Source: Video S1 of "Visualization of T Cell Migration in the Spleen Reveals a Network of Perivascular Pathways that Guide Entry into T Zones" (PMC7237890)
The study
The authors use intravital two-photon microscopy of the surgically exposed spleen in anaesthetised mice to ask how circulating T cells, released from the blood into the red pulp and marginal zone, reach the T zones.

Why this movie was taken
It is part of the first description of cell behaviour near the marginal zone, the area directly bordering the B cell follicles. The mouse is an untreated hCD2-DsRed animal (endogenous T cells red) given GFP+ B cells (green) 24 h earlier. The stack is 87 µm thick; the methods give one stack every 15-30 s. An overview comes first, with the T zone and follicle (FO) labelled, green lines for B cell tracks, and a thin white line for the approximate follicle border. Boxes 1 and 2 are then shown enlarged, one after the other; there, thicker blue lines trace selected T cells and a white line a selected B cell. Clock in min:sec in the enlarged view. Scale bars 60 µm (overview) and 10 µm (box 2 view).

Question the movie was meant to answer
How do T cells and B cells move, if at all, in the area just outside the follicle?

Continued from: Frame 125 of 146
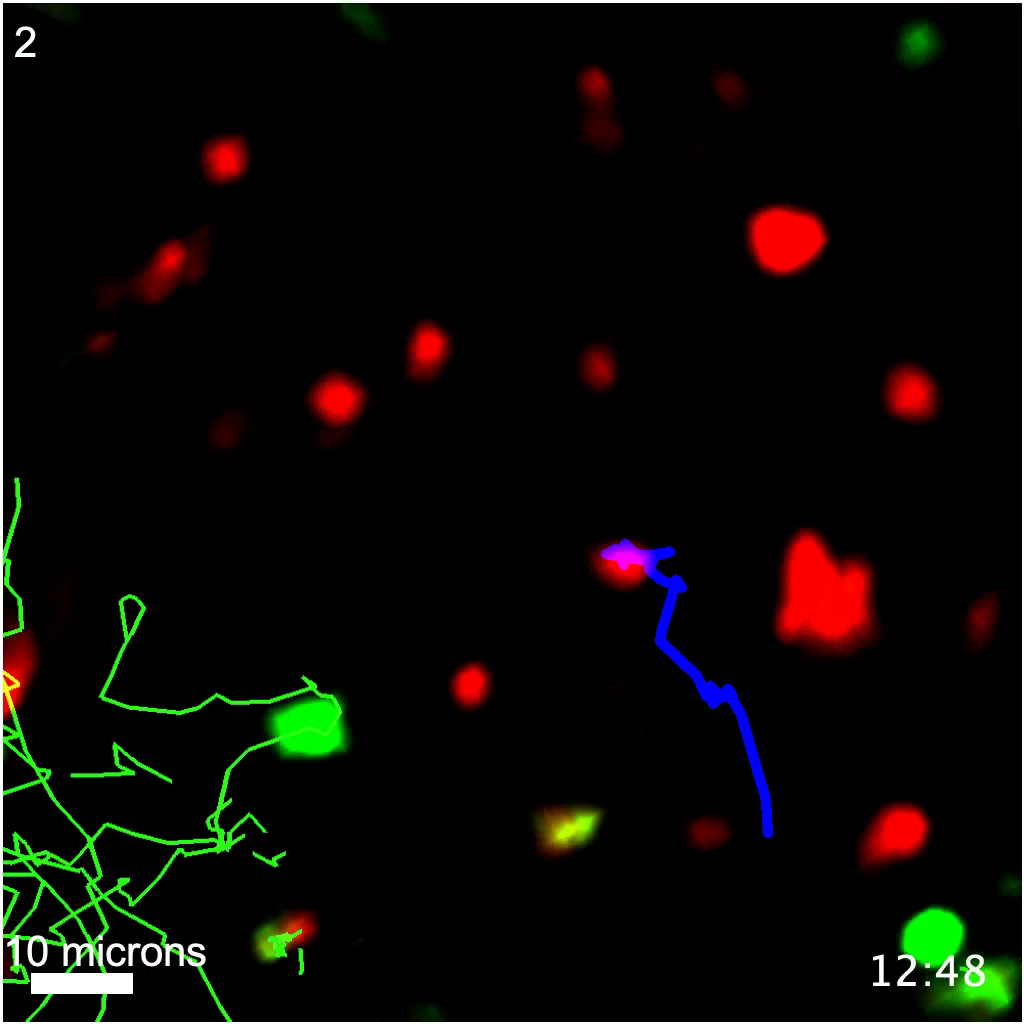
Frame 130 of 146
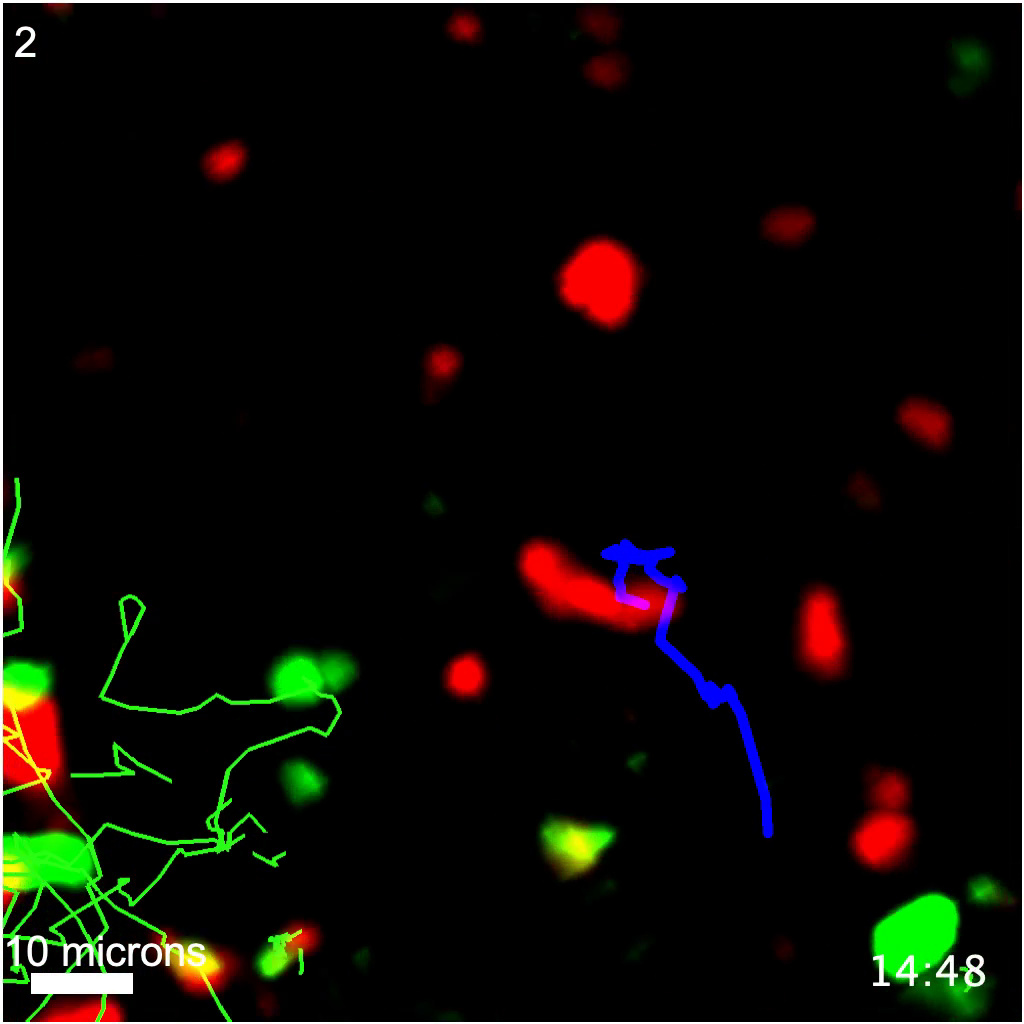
A crawling T cell leaves its neighbour and runs up to the marked "flying" T cell, which supports active migration outside the follicle. The two-peaked profile splits by 13:36, confirming two cells. One stays within a few micrometres, while the other advances its front about 17 µm in 72 s toward the follicle side, stretched to about 13 µm at 14:00. It then merges with the marked cell into one long profile, by touching it, passing it or lying at another depth, so the last 3 µm of the marked track are uncertain.

Farther out, a second T cell brightens, elongates and moves about 15 µm by 13:36, then slows. Its path differs from the first runner's, and mixed-signal bodies barely move, so neither shared flow nor drift explains both.

The B cell reaches only about 6 µm beyond the approximate follicle border, turns there at 13:36 and starts back at about 5 µm/min. This confirms the track as its own path and suggests exploration of the margin with return, perhaps drawn by follicular CXCL13.

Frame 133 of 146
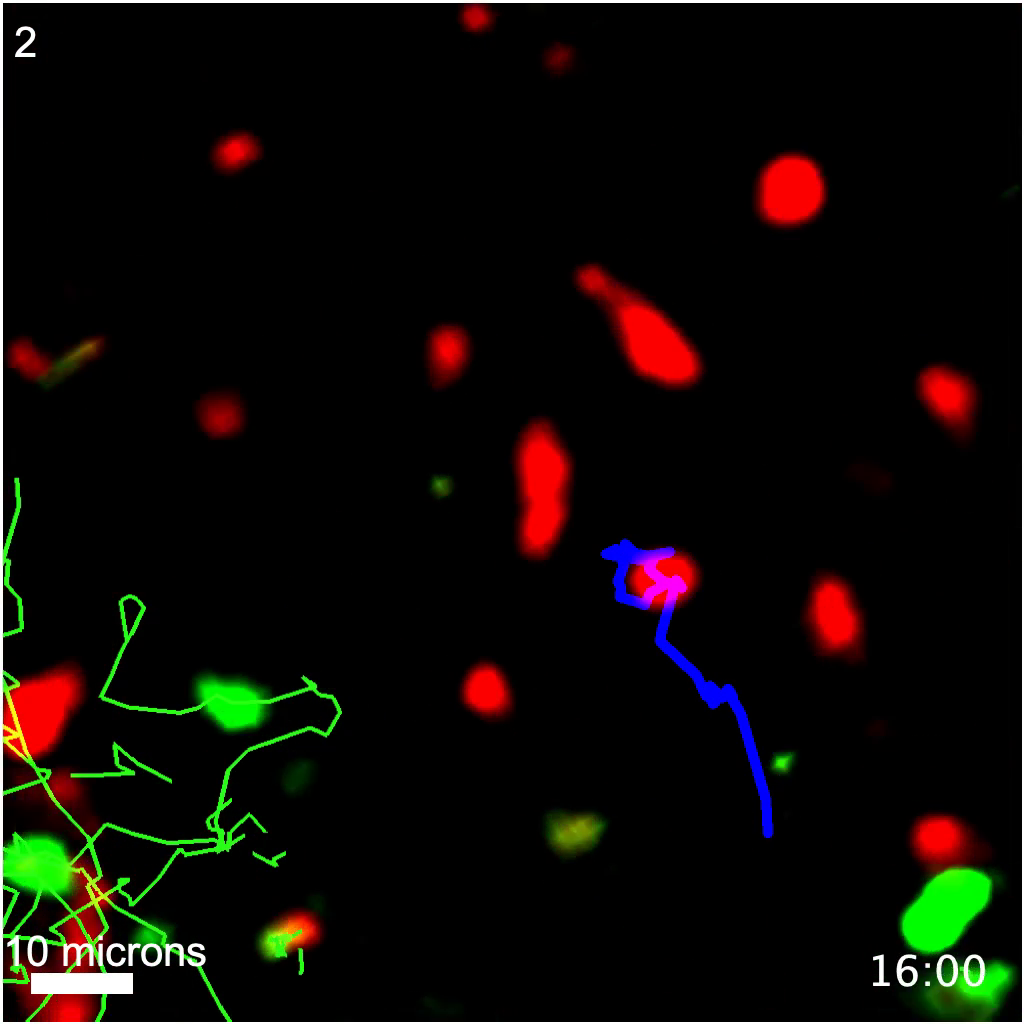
T cells outside the follicle keep crawling, and two of them show it in their shape. The runner proves distinct from the marked "flying" T cell: by 15:12 they have separated, with the runner on the follicle side trailing a tail. It then turns and shifts roughly 7 µm alongside the follicle by 16:00. Farther out, a broad T cell pushes out a lobe, and by 15:36 its bulk has moved into that lobe, leaving a narrow tail. This looks like actin extending the front and myosin pulling the rear through, perhaps past an obstacle, unless two cells overlap.

The marked T cell vanishes at 15:36 and returns, round, within about 3 µm of its last position. Several neighbours dim or vanish at the same moment, though the broad T cell and a lodged B cell stay bright. A brief, uneven depth shift is likelier than release and recapture at the same spot.

The B cell retraces about 7 µm along its track and crosses back to the follicle side of the approximate border between 15:36 and 16:00, strengthening the case for exploration with return.

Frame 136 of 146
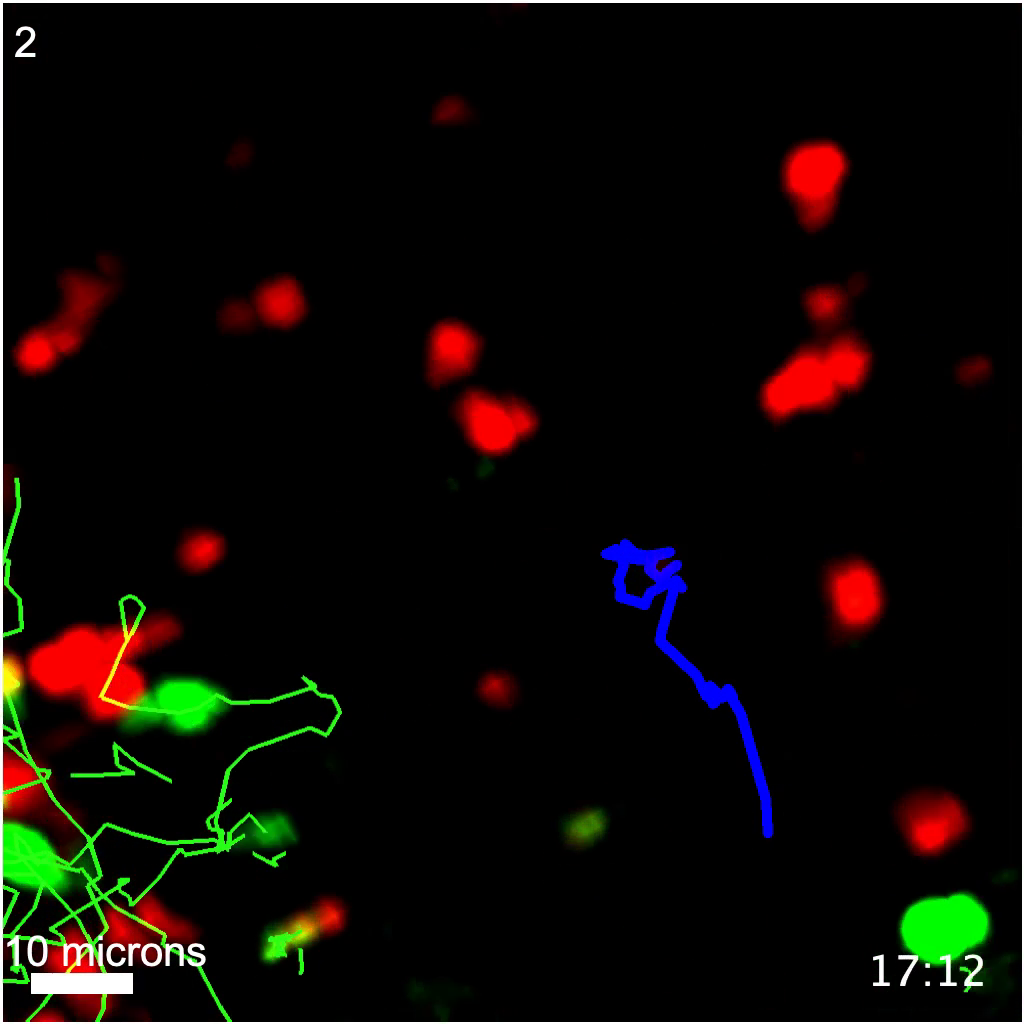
T cells show two kinds of active behaviour outside the follicle: sustained travel and probing in place. The broad T cell pulls in its tail, rounds into an angular body by 16:48, then elongates along a new axis, having moved about 17 µm away from the follicle in steps of roughly 5-7 µm. Its front and rear have probably been reassigned by actin and myosin. The runner keeps its earlier heading alongside the follicle, advancing about 8 µm in shortening steps until it reaches another T cell that barely moves, and it shortens as it slows. Farther out, a rounded T cell stretches to about 13 µm and then largely retracts, although a second, overlapping cell could contribute.

The marked "flying" T cell moves 1-2 µm, then is gone at 17:12. Some neighbours stay bright but others dim, so release into flow is possible but unproven.

The B cell returns another 4-5 µm, now about 8 µm inside the approximate border, and apparently touches T cells gathering ahead of it over the outer follicle. Those T cells rearrange too quickly to trace individually, so whether they entered from outside cannot be claimed.

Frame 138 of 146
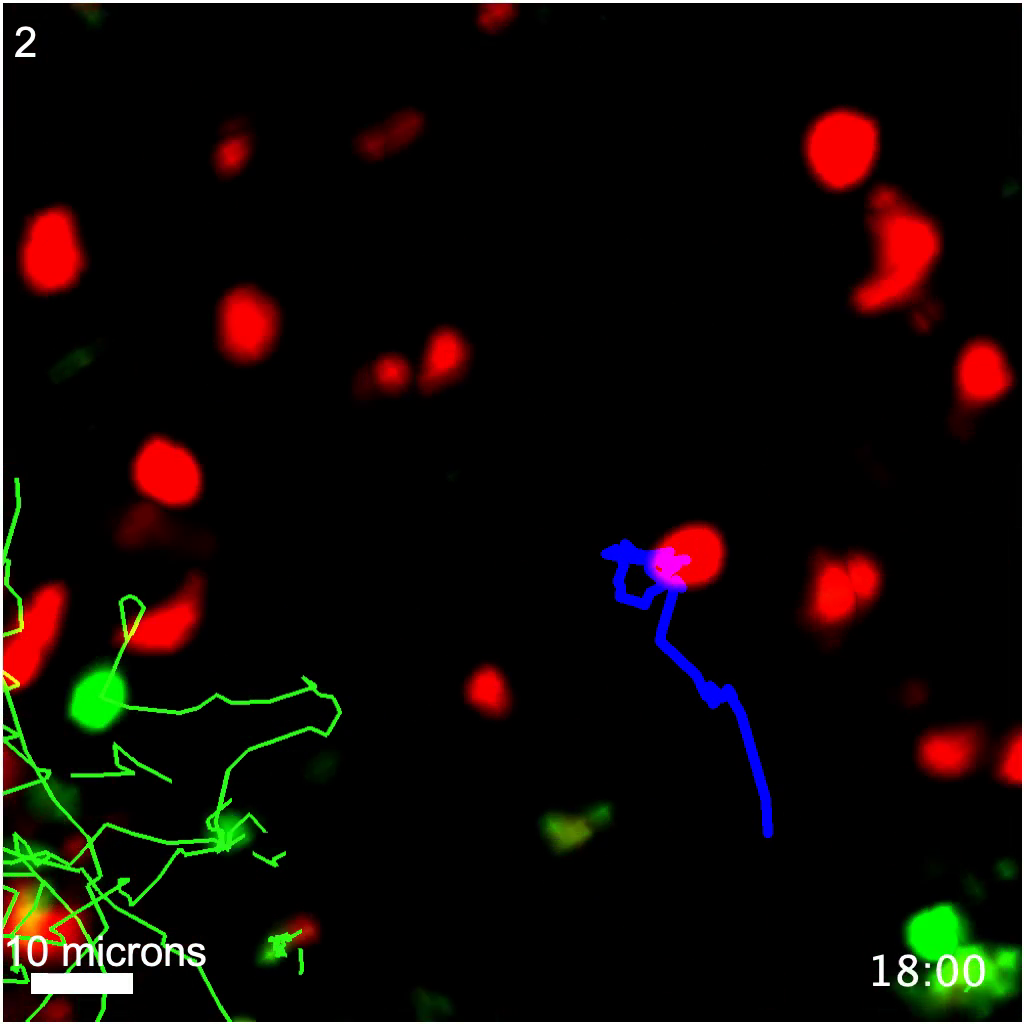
A B cell backtracks into the outer follicle after its short excursion, while T cells outside keep crawling on separate courses. The B cell covers another 8-9 µm in 48 s and rounds up about 15 µm inside the approximate border. The T cells gathered ahead of it have separated by 17:36, though their destinations are unclear.

Farther out, probably the same broad T cell extends a lobe away from the follicle by 17:36; at 18:00 most of its body lies there, trailing a curved tail. This again suggests actin extending the front and myosin pulling the rear forward. The runner slips past its nearly stationary neighbour, covering about 11 µm while dimming and shrinking, perhaps moving deeper.

The marked "flying" T cell reappears at its former site by 17:36, then shifts about 3 µm. Release into flow at 17:12, which I suggested, now looks less likely than a change in depth: another T cell also brightens in place. Replacement by a second cell remains possible.

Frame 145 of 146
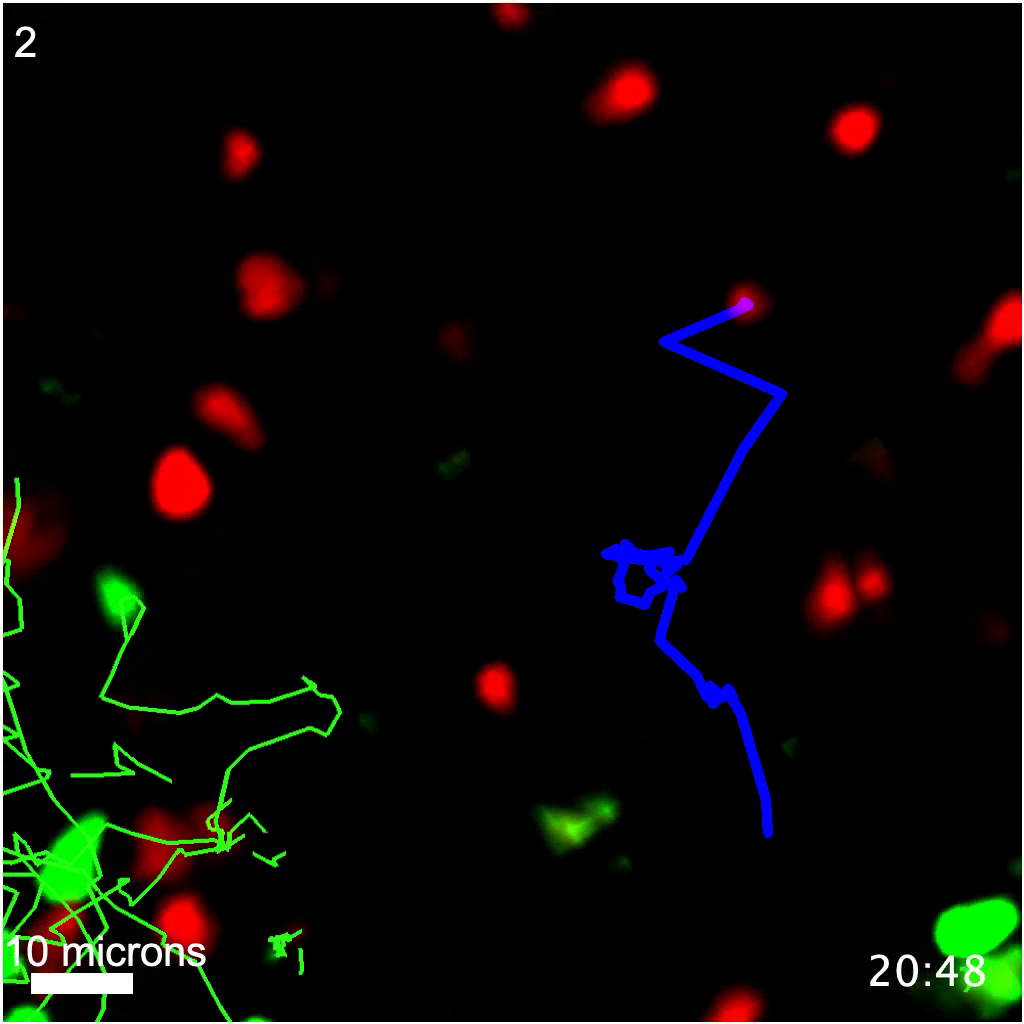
The marked "flying" T cell finally breaks loose: after about 12 minutes of hovering within a few micrometres, it covers 12-13 µm by 18:24 (about 30 µm/min) and another 6 µm by 18:48, still round and in a straight line. Detachment into blood flow is the likelier reading, but speed alone does not settle it: a box 1 T cell the authors call migrating took a step nearly as fast (about 28 µm/min). The zigzag that follows is less secure: a smaller, dimmer T cell was already at the next track point by 18:48, so the track may switch to it when the large cell disappears by 19:12. This second cell shifts about 8-9 µm by 20:00, then stays put.

Farther out, a T cell emerges from an overlapping pair and moves roughly 20 µm in 96 s, stretched, as a crawler would. Another creeps about 5 µm, trailing a tail.

The B cell, back inside the approximate border, turns outward again and covers about 10 µm at 5-6 µm/min, then pauses some 7-8 µm short of the border while dimmer and smaller, perhaps deeper. It is still exploring the follicle edge.

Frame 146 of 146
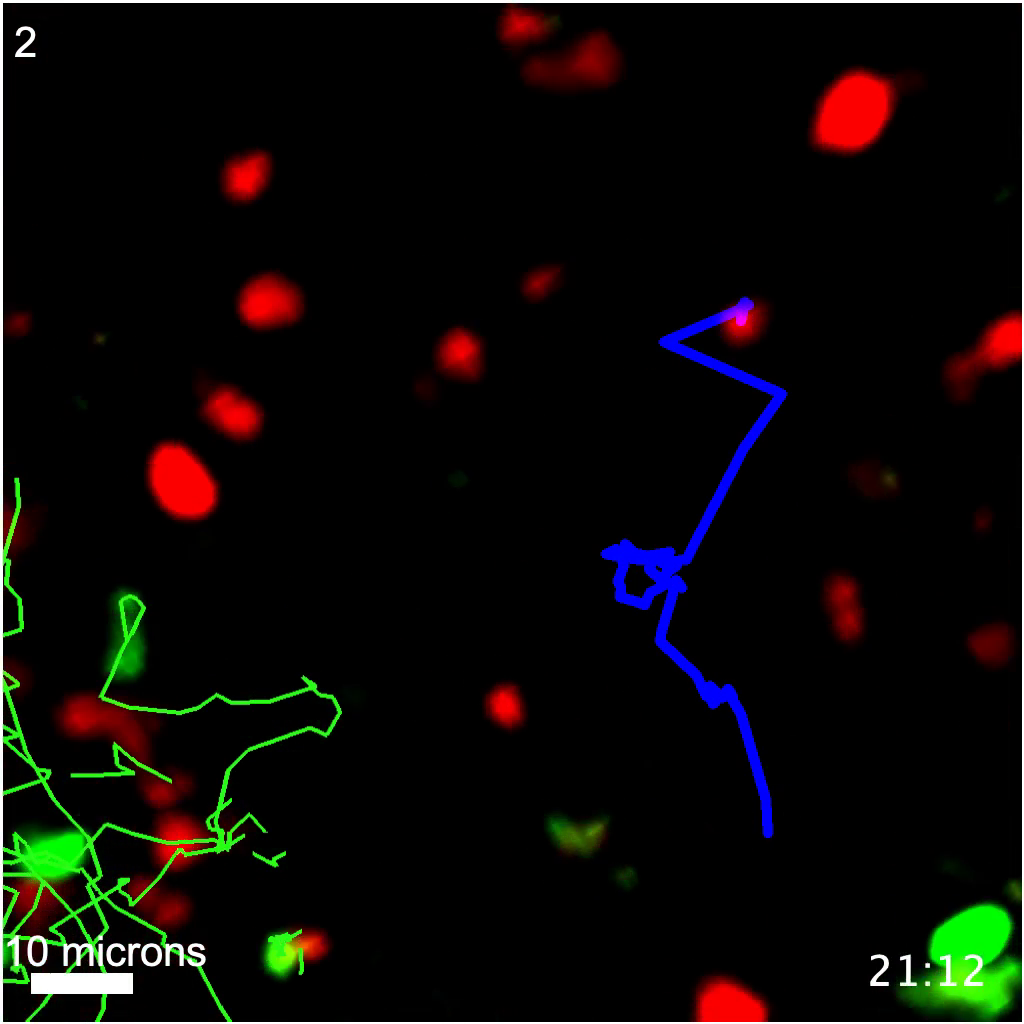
The B cell in the outer follicle turns and heads back along its path: its bulk moves about 5 µm in 24 s as it stretches to roughly 9 µm, still dim. It stays on the follicle side of the approximate border. Below it, T cells rearrange and one curved, elongated T cell appears, but its origin and entry into the follicle cannot be traced.

The T cell now carrying the "flying" track shifts about 2 µm, but several neighbours and a mixed-signal body shift 1-2 µm the same way, so this is probably tissue drift and the cell is held. Another T cell brightens almost in place, fitting a depth change.

Overall, the movie shows T cells crawling outside the follicle with pauses and reversals, while B cells mostly stay inside, explore the edge, or lodge and are sometimes released into probable flow. The unlabelled support that may guide T cells, and their route to the T zone, remain unseen.

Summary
T and B cells leave open blood spaces and must reach the T zone or follicle. From other work, CCR7 and CXCR5 ligands guide them there. Here, follicular B cells crawl along winding paths that mostly stop at the border. Outside it, T cells alternate pauses, runs and reversals.

In box 1, one T cell ran about 16 µm in 72 s after 14:00, and another ran back over crawled ground after 20:24. Both ended farther from the follicle than they began, by roughly 17 and 23 µm. The marked B cell was nearly stationary from 04:48, crept from 09:12, then jumped 27 µm between 10:24 and 10:48 (at least 65 µm/min), suggesting release into flow and recapture. A second B cell moved slowly toward the follicle in the first minutes.

Box 2 appears to cover the same 21 minutes. An unmarked T cell crawled about 37 µm from 02:00 to 05:12. The "flying" T cell mostly hovered until a 12-13 µm burst by 18:24, although its identity is uncertain after gaps. A B cell crawled from about 29 µm inside the approximate follicle border to only about 6 µm beyond it at 13:36, then returned inside by 16:00 and lingered in the outer follicle until 21:12. One T cell moved inward over the outer follicle from 08:00 to 11:12, but depth overlap leaves its entry unproven, and no T cell was followed to the T zone.

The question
Partly answered. Many T cells just outside the follicle crawl actively: neighbours move on separate courses, reverse and change shape (frames 38-83, 98-106, 130-145). B cells there more often lodge, jump or disappear, consistent with blood carriage (frames 49-58), but some move slowly in steps (frames 30-36, 113-116). The "flying" T cell suggests that the difference is not strictly by lineage. No flow marker is present, samples are 24 s apart, and depth overlap can hide or swap cells, so flow is inferred. It is secure only for the B cell jump, because the "flying" T cell's burst (30 µm/min) barely exceeds the fastest step of a "migrating" one (28 µm/min). A few selected tracks cannot give proportions, and the movie does not show how T cells reach the T zone.

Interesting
1. T cells revisit the same ground in both directions (frames 49-62, 83). An unlabelled stromal or vessel-associated support may confine them, or local cues may hold them. From other work, collagen-rich stroma guides directed lymphocyte migration inside the splenic white pulp (PMC13721799). Moderately sure of the reuse, unsure of the cause. Test: image labelled stroma and vessels, and compare track overlap with randomised paths.

2. Lymphocytes hover for minutes, then leave abruptly (frames 49-58, 139). Weak adhesion may give cells time either to begin crawling or to return to blood. From other work, shear flow detaches follicular B cells far more readily than marginal zone B cells (PMC5741619), which would suit the B cell's release. Moderate confidence for the B cell, low for the T cell because its track has gaps and may switch cells. Test: fast imaging with a plasma tracer, then acute blockade of LFA-1 or α4 integrins.

3. A B cell makes a roughly 30 µm outward journey, just crosses the approximate border and turns back (frames 111-138). It could be a follicular B cell turned by CXCL13 at the edge, or a marginal zone B cell, which shuttle between follicle and marginal zone (PMC5741619, PMC10761324). Fairly sure of the path, unsure of its identity or function. Test: transfer sorted subsets, and inhibit CXCR5 or S1P receptors.

